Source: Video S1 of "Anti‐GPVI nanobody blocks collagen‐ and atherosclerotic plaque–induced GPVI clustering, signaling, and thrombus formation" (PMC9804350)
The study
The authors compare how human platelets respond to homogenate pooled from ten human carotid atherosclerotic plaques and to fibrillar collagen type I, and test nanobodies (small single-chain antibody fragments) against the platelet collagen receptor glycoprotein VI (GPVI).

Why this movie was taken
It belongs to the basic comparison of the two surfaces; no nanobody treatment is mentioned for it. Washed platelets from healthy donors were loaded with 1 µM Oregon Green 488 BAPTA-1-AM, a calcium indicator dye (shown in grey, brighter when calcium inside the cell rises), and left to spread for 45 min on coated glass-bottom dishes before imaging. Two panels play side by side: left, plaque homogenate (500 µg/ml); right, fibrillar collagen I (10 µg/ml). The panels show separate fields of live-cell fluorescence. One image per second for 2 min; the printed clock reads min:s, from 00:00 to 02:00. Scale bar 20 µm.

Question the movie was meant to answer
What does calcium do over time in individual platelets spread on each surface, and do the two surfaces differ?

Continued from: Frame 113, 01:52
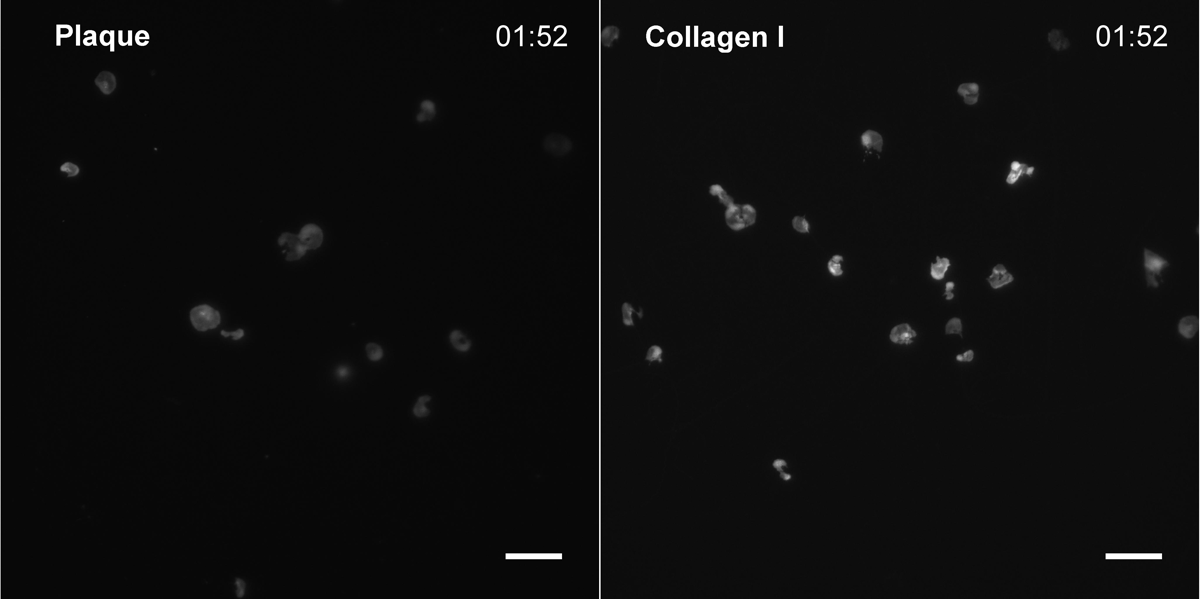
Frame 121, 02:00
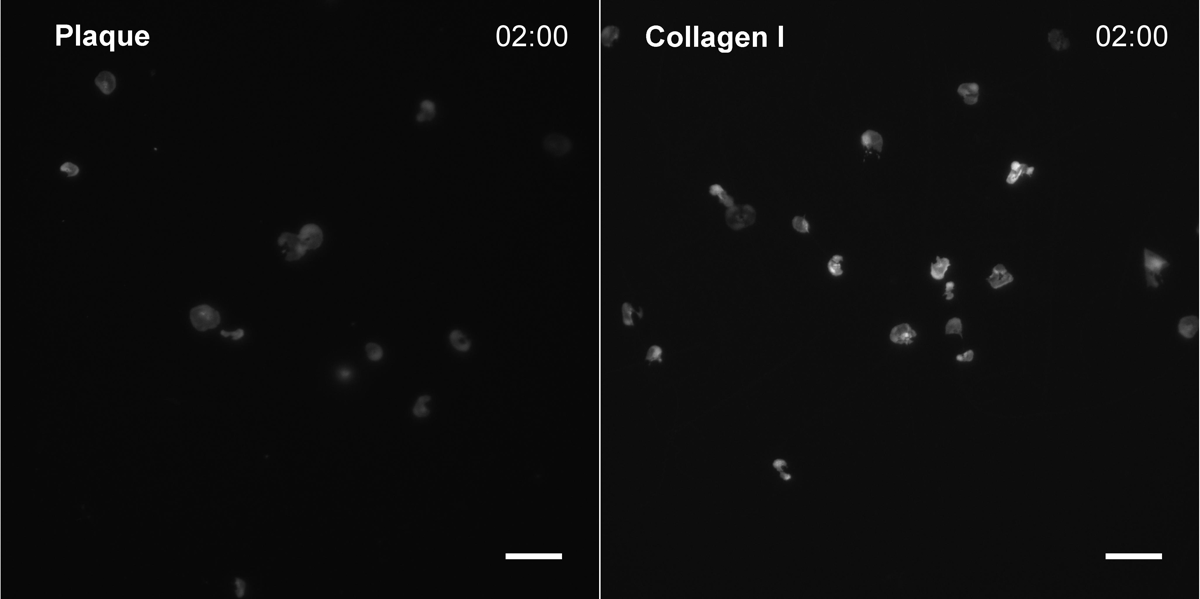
The round collagen platelet ends its run of calcium spikes abruptly. After its third spike it is still bright at 01:53 but close to its dim resting level by 01:55, and stays there with its outline unchanged. Its pumps probably outran release and entry once IP3 fell or its calcium channels closed. The elongated platelet touching it keeps its own level, so recovery is as cell-autonomous as firing. The whole episode lasted about 17 seconds, similar in length to those on plaque.

Other collagen platelets are still active. The spade-shaped cell, low since about 00:40, brightens again by about 40% between 01:53 and 01:57, its second small rise. The segmented cell holds its second rise at nearly half its first height. The two-lobed cell is almost at its starting level 82 seconds after firing.

On plaque, the well-spread round platelet returns to rest and no cell fires. Over two minutes, two plaque platelets had clear transients, one of them with two spikes, and nine collagen platelets rose at least once, several repeatedly. This suggests more frequent triggering on collagen, but one field per surface, with fewer cells on plaque, cannot establish it.

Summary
These spread platelets probably keep signalling through GPVI or other receptors: PLCγ2 makes IP3, which releases calcium from the dense tubular system, while calcium entry and pumps set how long the signal lasts. The movie shows only the calcium.

On collagen, nine platelets showed sudden or stepwise rises, first beginning around 00:11, 00:12, 00:22, 00:28, 00:31, 00:32, 00:38, 00:42 and 01:37. Four rose again: the first cell (near 00:30 and 00:46), the segmented cell (01:31), the spade-shaped cell (01:53), and the last, round cell, which spiked three times in 17 seconds. The two-lobed cell instead decayed smoothly and was almost at rest by 02:00. Four other initially bright collagen cells, and two plaque cells, lost about 40–50% over two minutes. Steady cells mostly lost under 15%, so bleaching alone does not explain this; they were probably recovering from earlier rises.

On plaque, most platelets stayed dim. The C-shaped cell spiked at 01:11 and again at 01:22 and was at rest by 01:34. The well-spread round cell jumped at 01:26, eased until about 01:49 and then recovered. Outlines barely changed.

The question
The movie answers this partly. Individual platelets on both surfaces produce abrupt, asynchronous calcium rises 45 minutes after plating, and on both some cells spike more than once. Others show one long decay. Collagen was more active here: about nine of 20 cells rose, against two of about 12 on plaque. Frames 00:00, 00:34 and 00:58 show cells falling and rising on collagen while plaque stays quieter; 01:38 and 02:00 show the round plaque cell raised, then recovered.

The difference is suggestive only. There is one field per surface, a single-wavelength dye and no calibration, and the brightest peaks are clipped. Two minutes is short for slow cycles. Coating concentrations differ, and the receptor was not tested.

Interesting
1. Touching platelets respond independently, as in the round plaque cell at 01:26 and the round collagen cell at 01:39–01:55. Firing may depend on each cell's own receptors and stores, with little help from released ADP or thromboxane. A possible exception is the spade-shaped cell, which rose about three seconds after the small cell beside it. I am fairly sure of the independence, less of its cause. Test: add apyrase and aspirin, and compare event timing with chance.

2. Time courses vary widely, from repeated spikes over 17 seconds to a smooth decay over some 80. Long decays may reflect persistent calcium entry. Orai1 is one candidate, though in mouse platelets its loss only partly affected responses to a GPVI agonist, depending on sex [PMC9600098]. In other work, oscillation means that platelets can still clear calcium, while procoagulant conversion needs a very high sustained level [PMC8910683]; recovery here argues against conversion in the cells that recovered. Sure of the variation, unsure of the mechanism. Test: remove external calcium or block Orai1, use a ratiometric lower-affinity dye, and add annexin V.

3. The two-lobed platelet's larger lobe doubled at 00:38 while the smaller gained only a third, although both started equal; one second later both were near maximum. Calcium release probably starts locally, perhaps at a contact with one of the faintly visible fibres, and crosses the bridge. Moderate confidence in the order, from one cell and one frame; low for the fibre. Test: image faster with labelled collagen and a volume dye.

